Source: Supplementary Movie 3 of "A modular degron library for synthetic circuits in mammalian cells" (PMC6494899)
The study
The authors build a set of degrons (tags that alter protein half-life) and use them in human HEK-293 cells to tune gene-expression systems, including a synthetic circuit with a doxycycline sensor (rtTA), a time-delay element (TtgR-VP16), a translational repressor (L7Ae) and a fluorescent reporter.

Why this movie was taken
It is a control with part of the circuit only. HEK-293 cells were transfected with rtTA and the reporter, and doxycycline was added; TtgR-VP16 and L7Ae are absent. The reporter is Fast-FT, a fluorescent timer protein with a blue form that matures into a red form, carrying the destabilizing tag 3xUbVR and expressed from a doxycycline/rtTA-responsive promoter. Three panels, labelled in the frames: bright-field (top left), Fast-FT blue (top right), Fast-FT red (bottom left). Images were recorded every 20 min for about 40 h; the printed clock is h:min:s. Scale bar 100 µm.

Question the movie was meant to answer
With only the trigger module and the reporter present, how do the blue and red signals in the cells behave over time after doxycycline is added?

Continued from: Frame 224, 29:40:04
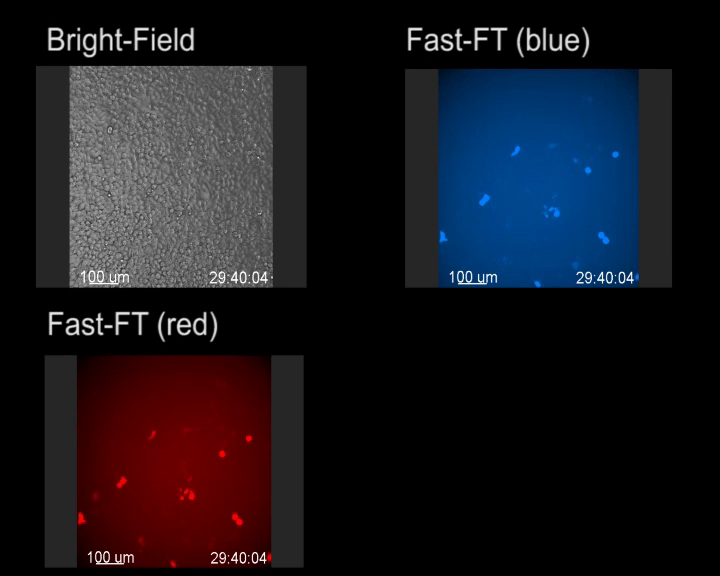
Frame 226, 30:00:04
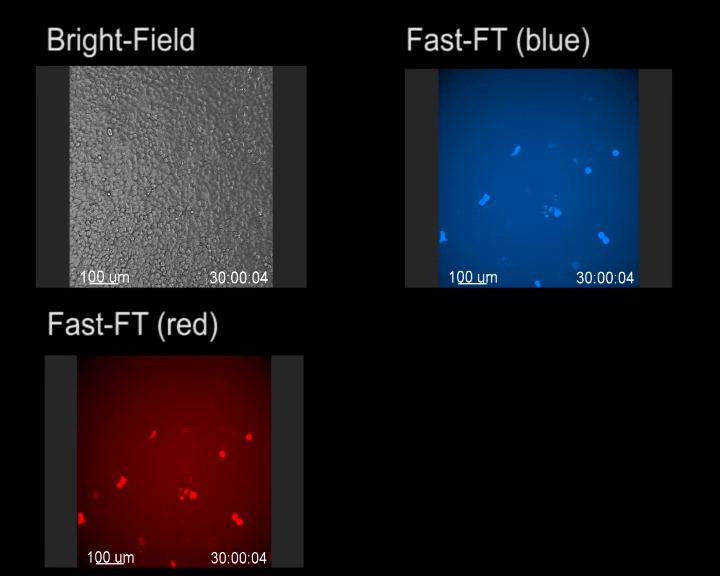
The dying central cell is still breaking down, while the surviving cells hold their reporter nearly steady. The upper member's fragments look smaller and have rearranged beside the larger intact body, which is now rounder and more distinct in both Fast-FT forms. That body is probably the surviving lower partner, though a large fragment is possible. The fragments still carry both forms, so they remain membrane-bound and have not yet leaked their contents, which suits apoptotic bodies better than outright rupture.

The cell at the lower-right corner has almost left the field, leaving little or no blue and only a trace of red at the edge. It was probably moving along the boundary, so its loss says nothing about expression.

Elsewhere, the lower-right pair, the left group and the right-margin cell keep both signals with only small changes in shape or position. Synthesis therefore appears to continue in the survivors, with no coordinated shut-off at 30 hours.

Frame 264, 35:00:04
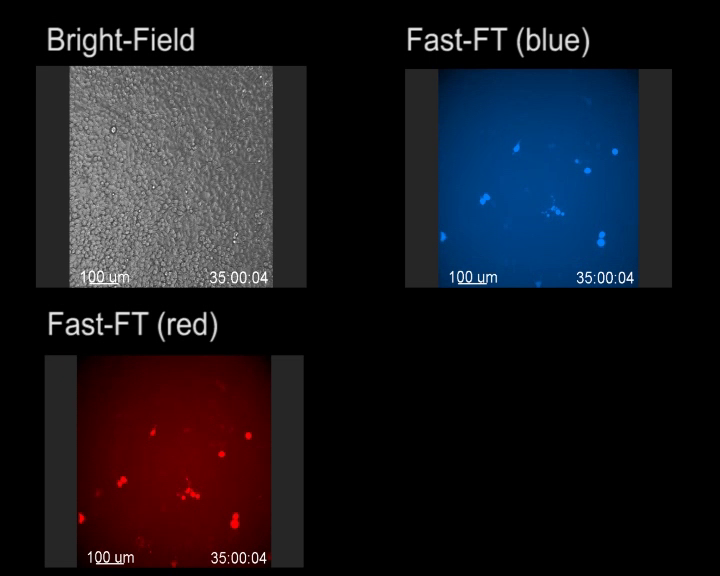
Cell death now takes more of the central reporter cells, while the rest show no shared shut-off. The larger central body, which I took for the surviving partner, stretches and splits into separate bodies by about 31:20. It was therefore either a second cell entering apoptosis later or a large fragment breaking further. The pieces keep both Fast-FT forms through 35:00, so their membranes probably still hold much of the protein. Their summed blue changes little while red rises, as expected if existing reporter goes on maturing, but this does not demonstrate ongoing synthesis.

The lower-right pair swings from a diagonal to a vertical arrangement by 33:20, and both cells look rounder. Refractile bodies are conspicuous at the matching place in bright-field from about 32:20, suggesting loosened attachment and perhaps early stress, though both cells remain bright. The upper-interior cell contracts to a teardrop with a thin tail.

A faint patch beside the right-interior cell becomes a compact blue spot, with only weak, spread-out red beside it, through rounding or new synthesis. The cell at the lower edge loses more than half of both forms from about 31:00 without changing place, suggesting thinning, weaker synthesis or loss. The left-margin cell also begins to shrink and lose total signal. The corner cell reappears briefly around 32:00 to 32:40, fitting movement along the boundary. The right-margin cell stays bright.

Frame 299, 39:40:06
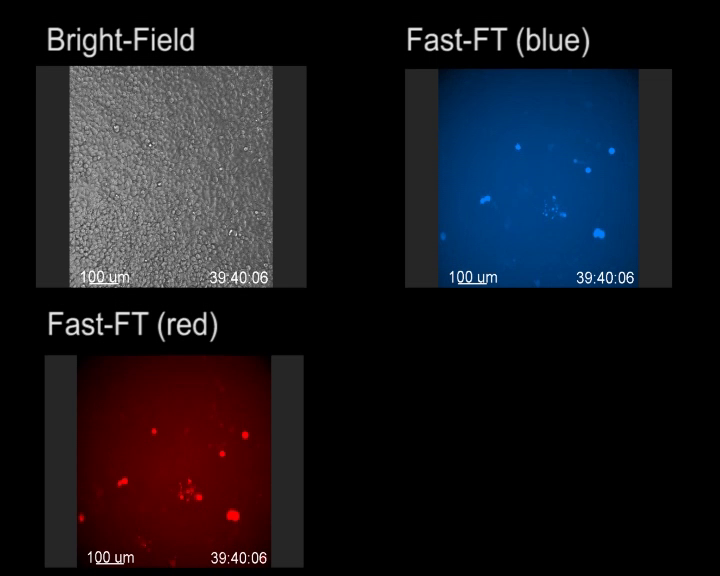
At nearly 40 hours, reporter output is fading in individual cells rather than being shut off across the population. The cell at the left margin, one of the earliest responders, shrinks and dims through this interval: summed over the cell, Fast-FT blue falls by more than half and red by somewhat less, and by 39:40 it is a small, rounded, faint body. Losing young reporter ahead of mature reporter suggests that synthesis is weakening, through plasmid dilution or failing health. It rounds up inside the margin rather than sliding out of view. The cell at the lower edge keeps fading in both forms too.

The dying central cells break down further: a larger body still present at 38:00 gives way by 39:00 to scattered specks around one brighter remnant. Both forms fall at that step, blue rather more than red. The remnant keeps clear blue and red, so fragments still hold reporter, but the cluster has become redder, as expected if little new protein is made and the rest matures inside membrane-bound pieces.

The lower-right pair swings from vertical to side by side, parts slightly around 37:20 to 38:00, then touches again. Both cells stay bright in both forms, so their loose, rounded state has not led to rupture. The upper-interior cell withdraws its tail and becomes a small, round body, through rounding up or early stress. The right-margin cell stays strong, so the switch probably remains on there.

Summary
Doxycycline-bound rtTA activates the Fast-FT promoter. New reporter becomes blue, then matures to red, while 3xUbVR should direct it to degradation. No cell showed reporter at 0:00. Blue was first suspected around 1:00–1:20 and was clear by 3:00 in a few cells, probably those with most plasmid. Red emerged in the leading cell around 3:40–4:00, and in its neighbour from about 5:40. Most cells never became detectably fluorescent, but new responders kept appearing until roughly 15–16 hours. By 25:00 most bright cells carried both forms, so synthesis and a mature pool coexisted.

Individual fates differed. The second responder faded out by about 12:00, and the third separated into two bodies, one of which persisted as a faint remnant. Central cells fragmented from about 25:40, probably by apoptosis; a lower-margin cell and the inner leading cell were each lost within 20 minutes, by 27:00 and 29:00. The left-margin cell shrank and dimmed over the last hours. At 39:40 several survivors, including the right-margin cell and lower-right pair, kept both signals while the surrounding layer had become nearly continuous.

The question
Blue rises first and red follows hours later; both then persist in many responding cells, without a shared shut-off. The frame at 0:00 shows neither signal, 3:59:59 shows blue with only one matching red spot, 14:40:00 shows red catching up, 25:00:02 shows both forms in most bright cells, and 39:40:06 shows both in survivors. This is the sustained output expected without L7Ae. The companion movies support that reading: with the full circuit (Supplementary Movie 1) blue peaks early and both forms are gone or nearly so by about 30 hours, whereas with the L7Ae plasmid but no TtgR-VP16 (Supplementary Movie 4) both persist to the end, as here. Each is a single field with few responders. The movie answers order and persistence clearly, but levels only partly, because the brightest cells reach the display ceiling (the leader's blue from about 3:00). It cannot isolate 3xUbVR's effect without an untagged reporter.

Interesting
First, red became detectable about 2 hours 20 minutes after blue in the leading cell, but typically three and a half to four hours after it in other cells, and about six hours in the dim older upper-interior cell. In other work Fast-FT blue peaks at 0.25 h and red reaches half-maximum at about 7 h at 37 °C [PMC8952768], so these lags mark the first visible fraction. Pool size probably sets detection more than maturation rate does (moderately sure). Single-cell traces with a constitutive plasmid marker, fitted to a synthesis–maturation–degradation model, would test this.

Second, several bright cells broke up or vanished after 25:00 while the layer filled in. Reporter load, transfection stress or light could kill them; apoptosis is likely for the fragmenting cells and rupture or detachment for those lost within 20 minutes, but the cause is unknown. Caspase and annexin V reporters, varied light dose and a comparison with untransfected cells would test this.

Third, the blue-to-red balance of the left-margin cell and central fragments shifted toward red late on. Surviving cells also became redder as their pools aged, but the central fragments shifted further, from near parity at 26:00 to about 0.4 at 39:00 in display units. Synthesis may stop while mature protein survives, perhaps because degradation also slows in fragments (tentative). Blocking translation with cycloheximide, with or without a proteasome inhibitor, would show how fast each form decays.

